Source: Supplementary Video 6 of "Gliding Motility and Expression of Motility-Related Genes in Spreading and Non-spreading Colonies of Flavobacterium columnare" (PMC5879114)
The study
The authors compare three colony types of the fish pathogen F. columnare strain B067, called rhizoid, rough and soft. They film cells at different nutrient levels and measure expression of genes linked to gliding and to the type IX secretion system.

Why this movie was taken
It is one of a set covering each colony type at low and high nutrient. Here the rough type, obtained by exposing the rhizoid type to bacteriophages, was placed between the chamber bottom and a layer of 2xN Shieh agar (peptone and yeast extract doubled), kept overnight at room temperature, and filmed at the colony edge. Single greyscale panel; confocal microscope, 488 nm laser, 60x water objective; no fluorescent marker is mentioned. Playback is 4 times real speed; no clock is printed. Scale bar 10 µm.

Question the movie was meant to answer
How do rough-type cells at the colony edge behave at high nutrient, individually and as a group?

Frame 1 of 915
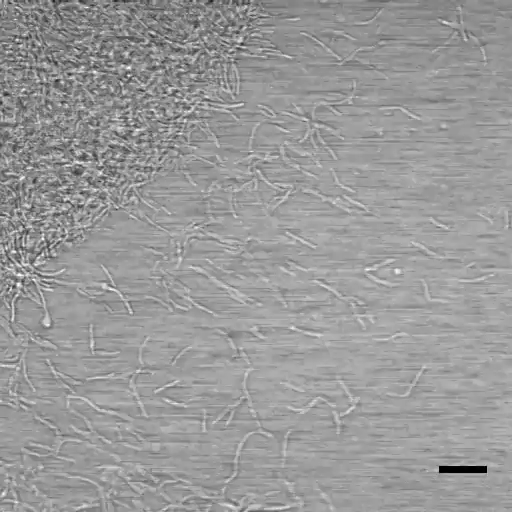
Flavobacterium columnare is a long, thin, flexible rod with no flagella, which moves by gliding over surfaces. In its relative F. johnsoniae, a motor in the cell envelope (GldL and GldM), powered by the proton gradient, drives adhesins such as SprB along a helical track on the cell surface. An adhesin gripping the substrate pushes the cell forward, and the type IX secretion system exports these adhesins, so secretion and motility are coupled. The movie asks whether phage-selected rough cells, well fed and pressed between agar and chamber floor, still glide, and whether they do so alone or together.

After a night of growth, the colony is a crowded mat of interwoven cells with a fairly sharp margin. Beyond it lie many separate rods, roughly 5–10 µm long, so cells have left the mat or grown in the gap. Some are joined at their ends into bent pairs or chains, probably unseparated daughters or cells sticking by their poles. Others overlap side by side or radiate from a common point, as in the tuft at the colony edge, which suggests cell-to-cell adhesion. They point in many directions, with no broad aligned raft advancing outward. One still frame cannot show which cells are gliding; that needs later frames.

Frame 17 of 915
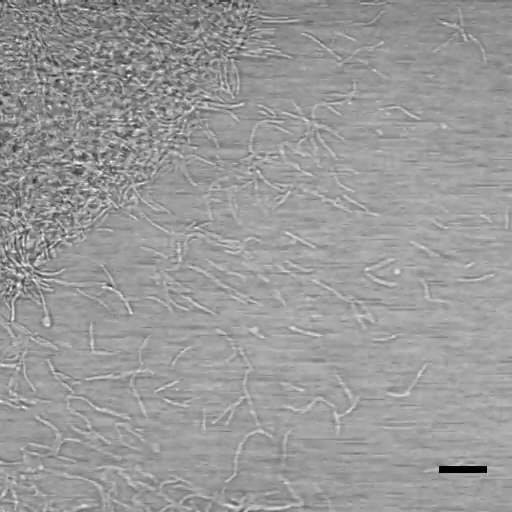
The rough cells outside the mat are holding their places rather than gliding. The bent pairs, the long chain and the branched cluster keep their positions and angles, and the colony margin does not advance. The interval probably spans about 2 s, in which an *F. johnsoniae* cell gliding at its usual 1–2 µm/s (PMC8986121) would cover 2–4 µm; the rods that can be followed shift by no more than about 0.1 µm.

The free ends are as still as the joints. A thin rod of the tuft lies out across the gap toward a neighbouring pair, and a wavy single cell lies farther out; both keep their course, although scan-line noise hides parts of thin rods that run along the lines in any one frame, which can mimic shortening or tilting.

Strong adhesion along the body, pressure from the agar, or idle gliding motors could each contribute to the stillness, and these frames cannot separate them. The persistent pole-to-pole joints support attachment over chance overlap, but do not distinguish unseparated daughters from sticky poles.

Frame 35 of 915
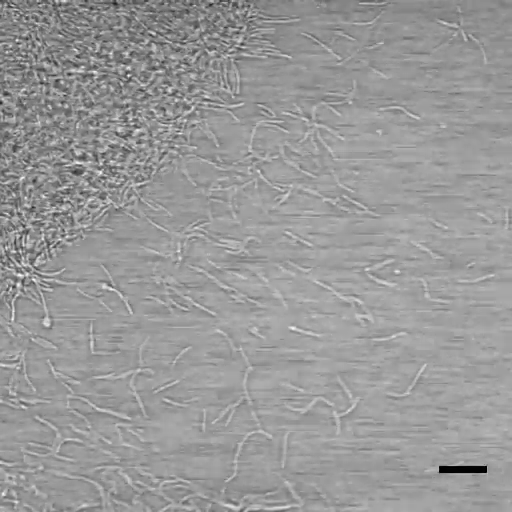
The rough cells stay fixed in place, free ends included, over roughly another 2 s (at ordinary video rates). The wavy outlying cell keeps its length and bends, the thin rod of the tuft keeps lying toward the neighbouring pair, and the small forked group keeps both its junction and the positions of its loose tips.

That stillness says something about attachment. A rod held at one pole in liquid would sway at its other end by Brownian motion; these tips do not visibly do so, which points to cells held at several points along the body or pressed against the floor by the agar. In electron micrographs of this strain's rough type grown between glass and agar, short filaments tie cells to the surface and to each other (PMC4094633), and such filaments are a plausible but unseen anchor here. No cell leaves the mat, and its margin does not advance.

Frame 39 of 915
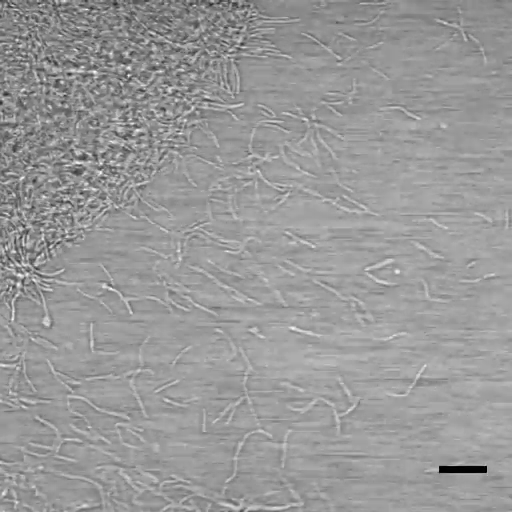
The rough cells do not visibly change over what is probably about half a second, too short to test gliding. The star-shaped cluster out beyond the colony edge keeps its layout: its rods radiate from one hub, one of them curving away from the colony, and each remains at its angle. A shared sticky contact at the hub or a local patch of matrix could hold them there, but the frames show only the arrangement.

The V-shaped pair, the forked groups, the long chain and the mat margin also hold their places.

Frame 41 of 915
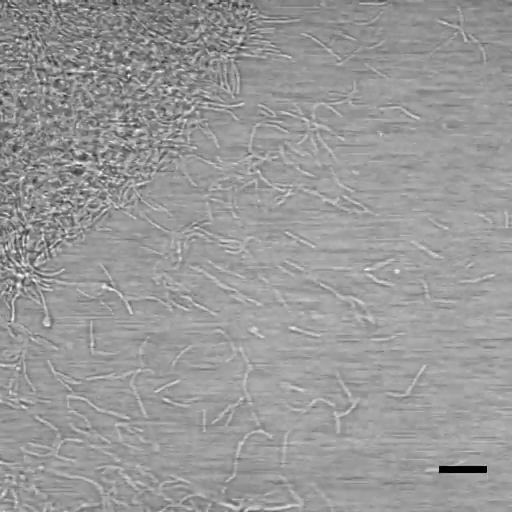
The rough cells show no change over this interval of two frames, probably about a quarter of a second. The star-shaped cluster's curved arm arches from the same hub, the outlying L-shaped pair keeps both arms, and the V-shaped pair keeps its angle. Small differences in how clearly a thin rod shows are within the scan noise and do not report tilting. The interval is too short to test gliding.

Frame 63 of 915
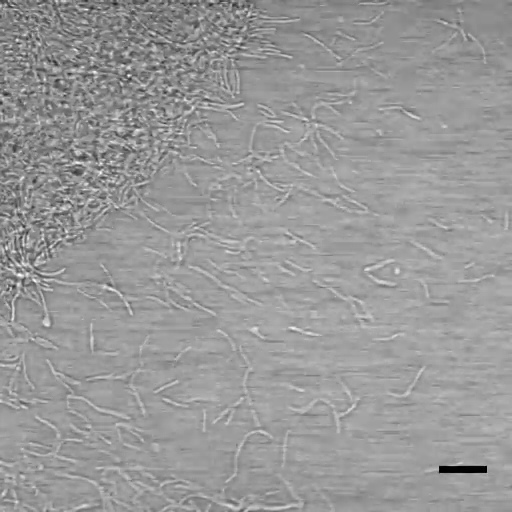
The rough cells remain attached, and this interval tests gliding better than the last two. At ordinary video rates, with playback at four times real speed, it covers roughly 3 s, in which a cell gliding at the 1–2 µm/s seen in *F. johnsoniae* would move about 3–6 µm. No isolated rod that can be followed moves by more than about 0.1 µm: the V-shaped pair keeps its joint and angle, the forked groups keep their junctions, and the mat margin stays put.

The angled pair just beyond the V-shaped pair keeps its low arm at the same joint and angle, and the arms of the star-shaped cluster keep theirs. Neither travel nor swaying is therefore visible. Firm adhesion, agar pressure and inactive motors all remain possible causes, and creeping below about 0.03 µm/s would escape notice here.

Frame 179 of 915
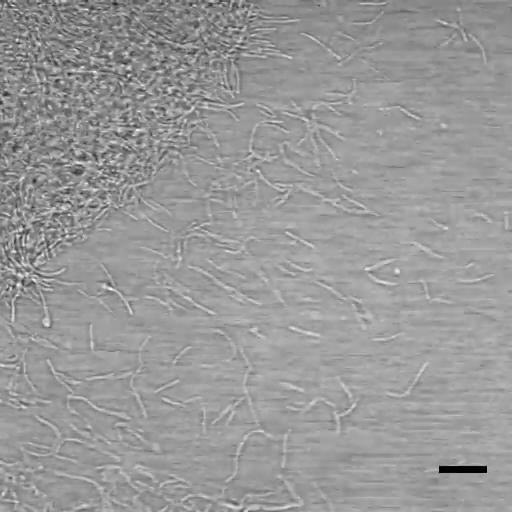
The rough cells outside the mat stay where they are, and this longer interval makes the case against gliding much stronger. At ordinary video rates it covers roughly 15 s of real time, enough for a cell gliding at 1–2 µm/s to cross 15–30 µm. The rods that can be followed shift by about 0.1 µm or less: the V-shaped pair keeps its joint, the forked group its junctions and the long chain its course, while the mat margin has not advanced.

The free ends do not fluctuate visibly either. In *F. johnsoniae*, cells whose proton gradient is strongly reduced stop gliding yet still jiggle about one place (PMC8986121). Here even that jiggling is missing, so idle motors alone would not explain the picture; something must also hold the bodies, either adhesion along much of the length or pressure from the agar. Whether the motors are running beneath that hold cannot be told.

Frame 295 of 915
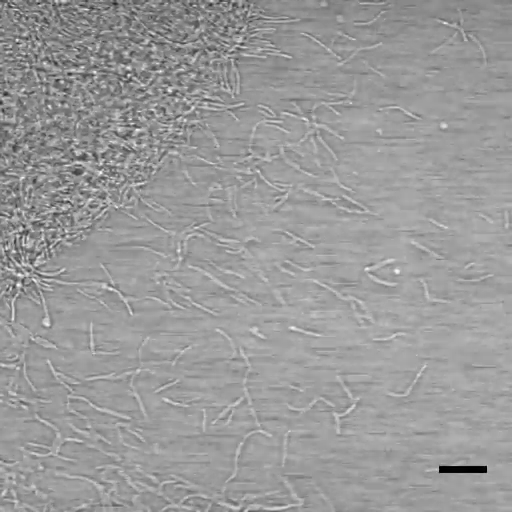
The rough cells outside the mat stay held for roughly another 15 s (at ordinary video rates), so the lack of gliding now extends over two consecutive long intervals. The V-shaped pair, the long chain and the star-shaped cluster keep their positions to within about 0.1 µm, the mat margin does not advance, and no raft or file of cells leaves the colony. The upright rod below the tuft and the arm at its foot form an end-joined pair that holds its right angle.

The one lasting change is inside the mat: a spot about 1 µm across loses its brightness within roughly a second, about midway, and stays dim. A cell in the stack probably shifted or tilted slightly there, so the crowded interior is not wholly frozen, but the change is local and carries no cell outward.

With so little travel here, the scattered cells probably reached their positions earlier in the overnight culture, by growth, drift or past gliding.

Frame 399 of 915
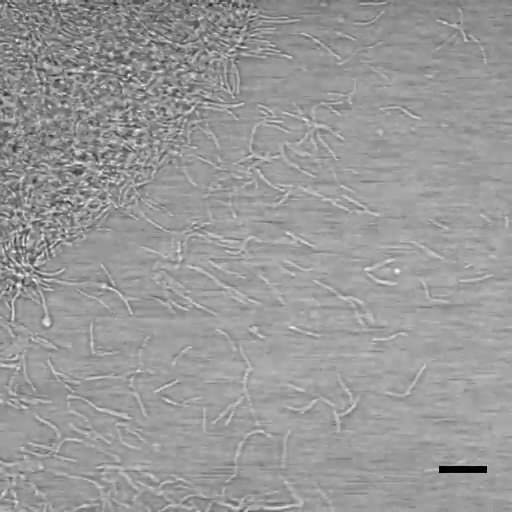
The rough cells stay held for roughly another 14 s (at ordinary video rates), making about 45 s of near-stillness across the last three long intervals. The V-shaped pair and the wavy outlying cell have moved by no more than about 0.1 µm in that time, so any net creep is probably below about 0.003 µm/s, far under the 1–2 µm/s of gliding *F. johnsoniae*.

The paired rods at the outer end of the short chain beside the V keep their spacing and stay attached to the chain, and both arms of the nearby angled pair keep their angle. Contacts between neighbours are thus as stable as contacts with the floor, with no sign of cells pulling one another along.

As a group, the cells form no moving file or raft: contact holds them together without producing collective advance. Motor activity itself remains untested.

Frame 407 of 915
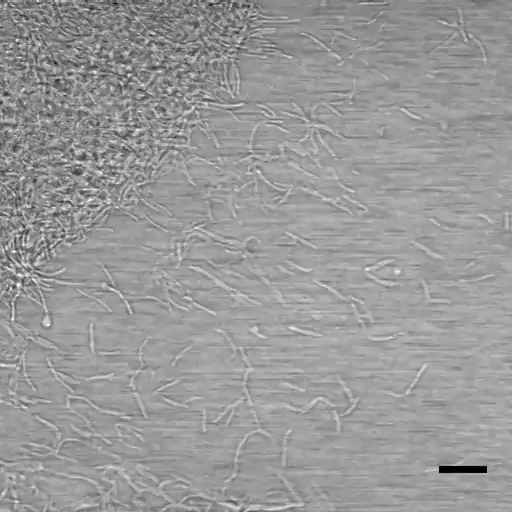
The rough cells do not move over roughly another second (at ordinary video rates), too short to test gliding further. The V-shaped pair keeps its joint, the wavy cell below it keeps its bends, the forked group keeps its junctions and the mat margin holds.

The low arm of the angled pair beside the V is faint in one sampled frame and complete in those before and after, at the same place. Scan noise, which breaks up thin rods lying along its lines, explains such a gap without any tilting of the cell.

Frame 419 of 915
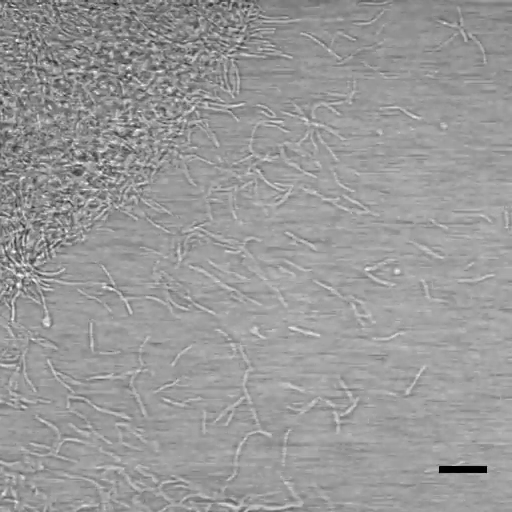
The rough cells outside the mat remain anchored over another 1.6 s or so (at ordinary video rates), time enough for a 1–2 µm/s glider to travel 1.6–3 µm. No isolated rod that can be followed does this; the long branched chain keeps its course, the V-shaped pair its joint and the mat its edge.

The outlying forked group shows how these cells meet. The curved arm touches the downward rod, while the arched cell ends roughly 1 µm short of it, and both relations hold steady. The group is therefore partly joined and partly just close neighbours, each probably fixed to the floor in its own right; the contact that does exist could be an undivided septum or a sticky pole.

Deep in the mat, a small spot begins to dim, probably a slight shift of one cell in the stack. Nothing comparable happens among the scattered rods.

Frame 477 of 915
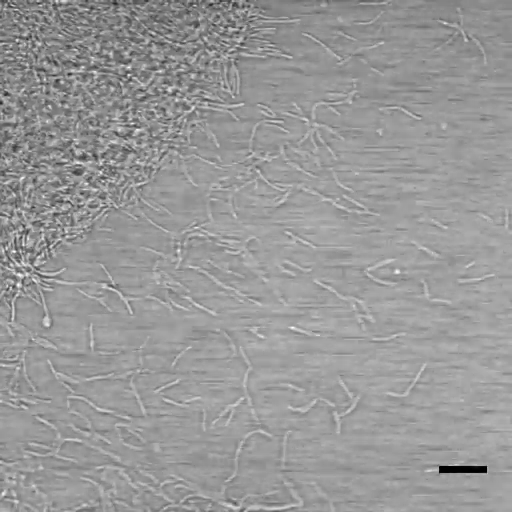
The rough cells outside the mat stay put for roughly another 8 s (at ordinary video rates), time for a 1–2 µm/s glider to cover 8–15 µm. The V-shaped pair, the wavy outlying cell and the mat margin show no such travel, so whatever holds the cells still outweighs any propulsion.

The contacts hold too. At the mat-side end of the long branched chain, the terminal rod curves in beside its neighbour and stops about 1 µm from it, and that gap neither opens nor closes. The two are probably separate cells lying close together rather than daughters sharing a septum, though a link too thin to see is possible.

Inside the mat, the spot that had begun to dim stays dim, so the change there is a lasting small displacement rather than a flicker. It is not followed by any movement at the margin.

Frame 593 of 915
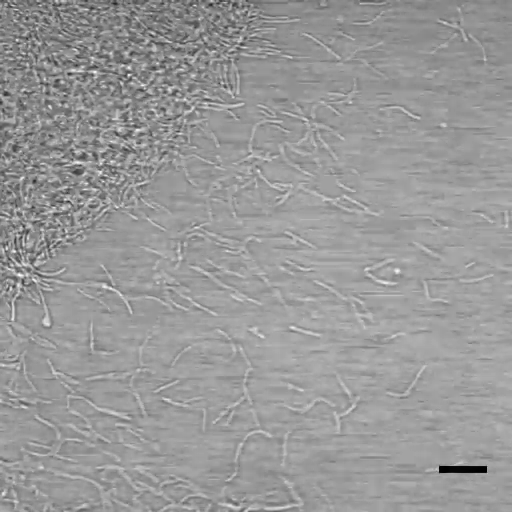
The rough cells outside the mat stay still for roughly another 15 s (at ordinary video rates), and no gliding begins. The V-shaped pair has shifted by no more than about 0.1 µm over the movie so far, more than a minute of real time, so its net creep is probably below about 0.002 µm/s. The mat margin holds too, and no cells leave it as a group.

The wavy cell below the V keeps its full length, the rod beside the outlying forked group keeps its own, and the foot arm of the upright rod below the tuft stays at its joint. Even a round body about 1 µm across beside the V stays put, where a free particle in liquid would wander. The agar may therefore press everything against the floor, which keeps clamping in play alongside adhesion.

A few small spots inside the mat change brightness over several seconds and stay changed, so slight rearrangement continues in the crowded interior.

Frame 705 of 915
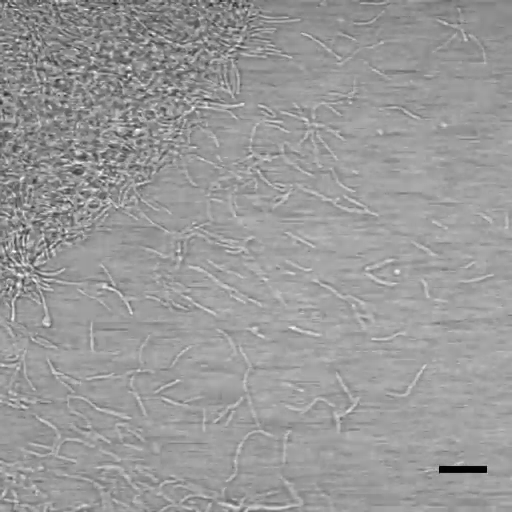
The rough cells outside the mat remain anchored for roughly another 15 s (at ordinary video rates), and still none starts gliding. The V-shaped pair keeps its joint and has shifted by no more than about 0.1 µm across more than 90 s of real time, so its net creep is probably near or below 0.001 µm/s. The mat margin holds, and no group of cells moves out from it.

Within each end-joined pair, both partners are equally steady: the low arm of the angled pair beside the V and the foot arm of the upright rod below the tuft keep their places, as do their partner rods. Each cell is thus probably fixed to the floor, or pressed onto it, rather than hanging from its neighbour's pole.

Small spots in the mat again change brightness and stay changed, one of them within a few seconds. These are probably cells settling, growing or tilting in the stack, and they do not add up to outward movement.

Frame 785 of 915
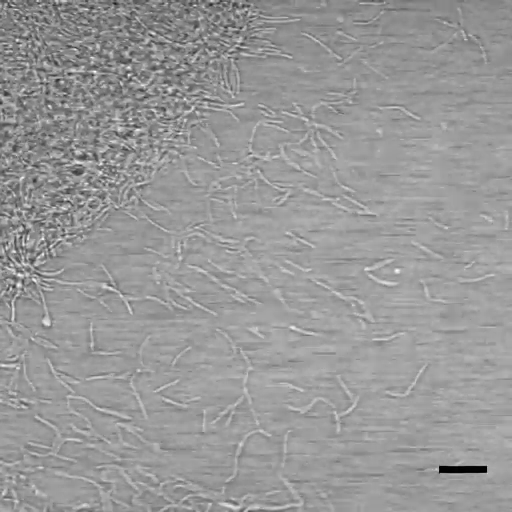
The rough cells stay fixed for roughly another 11 s (at ordinary video rates), during which a 1–2 µm/s glider would cover about 11–21 µm. The V-shaped pair, the wavy cell below it and the mat margin show no such travel, and no group of cells leaves the colony.

Both end-joined pairs, the angled one beside the V and the right-angled one below the tuft, keep both arms at the same angle. An undivided septum would keep the poles together, but it would not fix the angle; that needs each cell to be held along its body as well. The paired rods at the outer end of the short chain keep their spacing, so side-by-side contact is not tightening either.

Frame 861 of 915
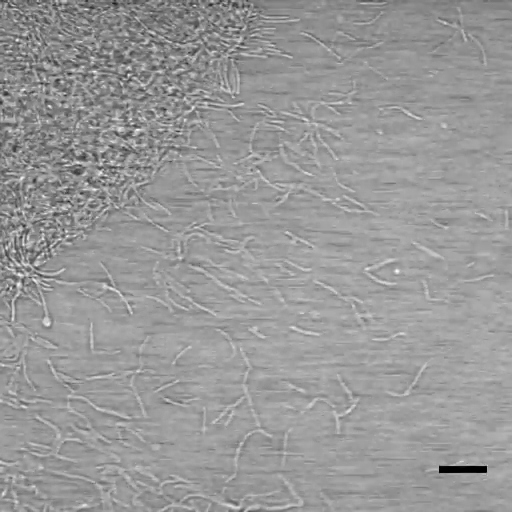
The rough cells remain anchored for roughly another 10 s (at ordinary video rates), time for a 1–2 µm/s glider to cover 10–20 µm. The V-shaped pair and the wavy cell below it stay within about 0.1 µm of where they were, now after nearly two minutes of real time, the mat margin does not advance, and no group of cells leaves it.

Neighbour contacts neither form nor break. The paired rods at the outer end of the short chain keep their spacing, and in the long branched chain the mat-side rod still curves in beside its neighbour with the same narrow gap. Cells pulling on one another with working adhesins would be expected to shift such loose arrangements over this time; that none shifts suggests weak pulling, strong holding, or both. Motor activity remains untested.

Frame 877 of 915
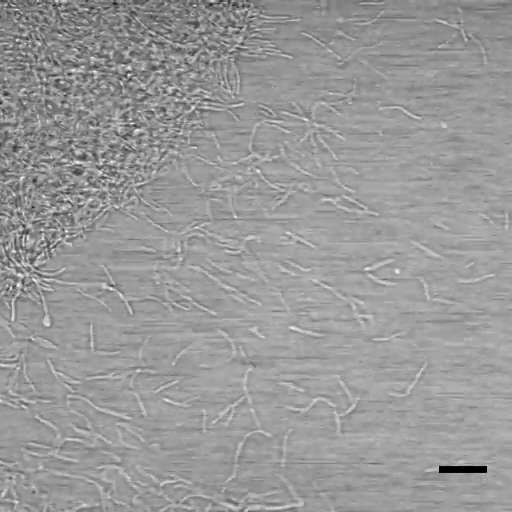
The rough cells show no change over roughly another 2 s (at ordinary video rates), time for a 1–2 µm/s glider to cover 2–4 µm. The V-shaped pair, the wavy cell below it and the mat margin do not travel, so this adds only slightly to the case against gliding.

In the outlying forked group, a rod meets the far foot of the arched cell at an angle and keeps that position, so the group is a chain of several cells lying pole to pole. Such chains would suit cells that divided on the spot and stayed where they were, though sticky poles could also assemble them. The low arm of the angled pair beside the V likewise stays at its joint and angle.

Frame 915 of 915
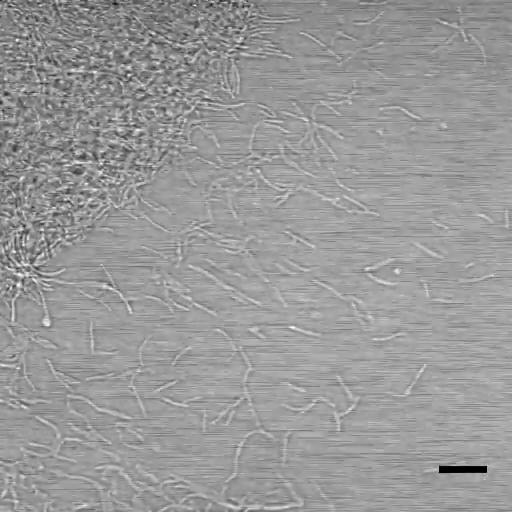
The rough cells stay fixed to the end, and over another 5 s or so (at ordinary video rates) neither the V-shaped pair nor the wavy cell below it travels, though a 1–2 µm/s glider would cover 5–10 µm. The gap beside the mat-side rod of the long branched chain and the joint of the angled pair beside the V are both unchanged.

Over about two minutes, well-fed rough cells at this edge neither glide nor visibly sway: those that can be followed hold position to about 0.1 µm, and as a group they make no outward advance. Only a few small spots inside the mat change. Loss of gliding is known for the phage-resistant rough type (PMC3534065) and fits what is seen, but the missing sway shows that the cells are also firmly held, by adhesion, by the agar, or by both. The movie cannot distinguish idle motors from firmly held working ones, nor show whether rough type or high nutrient causes the stillness; that needs the other colony types and the low-nutrient films.

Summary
*Flavobacterium columnare* glides without flagella. In its relative *F. johnsoniae*, an envelope motor driven by the proton gradient moves surface adhesins exported by the type IX secretion system, and their grip on a surface carries the cell at about 1–2 µm/s (PMC8986121). Net travel therefore needs both a working motor and attachments that release. In this movie, phage-selected rough cells showed attachment without travel. Over 915 frames (about two minutes of real time, assuming roughly 30 frames per second playback), the V-shaped pair, the long branched chain, the star-shaped cluster and the other rods followed outside the mat shifted by no more than about 0.1 µm, a net creep near or below 0.001 µm/s. The mat margin did not advance. Free ends did not visibly sway, joints neither opened nor closed, and pairs kept their angles; thin rods that seem to fade in single frames are hidden briefly by scan noise. The only lasting changes were small spots inside the mat, about 1 µm across, that changed brightness and stayed changed, for example near frames 245 (about 33 s) and 417 (about 56 s). Cells in the stack probably shifted or tilted slightly there.

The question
The movie answers this partly. Individually, the rough cells that could be followed at high nutrient neither glided nor swayed. As a group, they kept a dense mat, clusters and end-joined chains, and no raft or file advanced. Frames 63–179, 179–295, 295–399 and 477–593 show this best, since each interval lasts about 14–15 s, and comparing frames 1 and 915 confirms it. The description is clear for this edge over two minutes, but individual cells inside the mat could not be followed. The cause is unresolved. Phage-resistant rough cells are known to lose gliding (PMC3534065), yet the paper's colony films of rhizoid and soft cells at the same nutrient level are almost as still, and so is the low-nutrient rough film. The stillness here therefore cannot be assigned to the rough type or to nutrient; the overnight preparation under agar, adhesion and idle motors could all contribute.

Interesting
1. One rod in the tuft at the colony edge ends in a rounded swelling about 1.5 µm wide that persists from frame 1 to 915. It could be a membrane bleb, an attached vesicle or a cell losing its rod shape; vesicles up to about 1.5 µm occur in rough colonies of this strain (PMC4094633). Its presence is clear, its identity uncertain. Membrane and cell-wall dyes, a viability stain and electron microscopy would distinguish these.

2. Rods radiate from shared hubs in the tuft and the star-shaped cluster, and both hubs and arms last throughout. Sticky poles or locally secreted matrix could hold them. I am confident of the arrangement, not the cause. Lectin or adhesin labelling, and protease or DNase treatment, would test this.

3. Free tips, and a small round body beside the V, stay as still as the joints, although a loosely held end should sway in liquid. Adhesion along the body or clamping by the agar could do this. Confidence is high for the stillness and low for the cause. Filming before and after lifting the agar or adding liquid, with beads in the gap and a proton-gradient inhibitor as a control, would separate clamping, adhesion and motor activity.

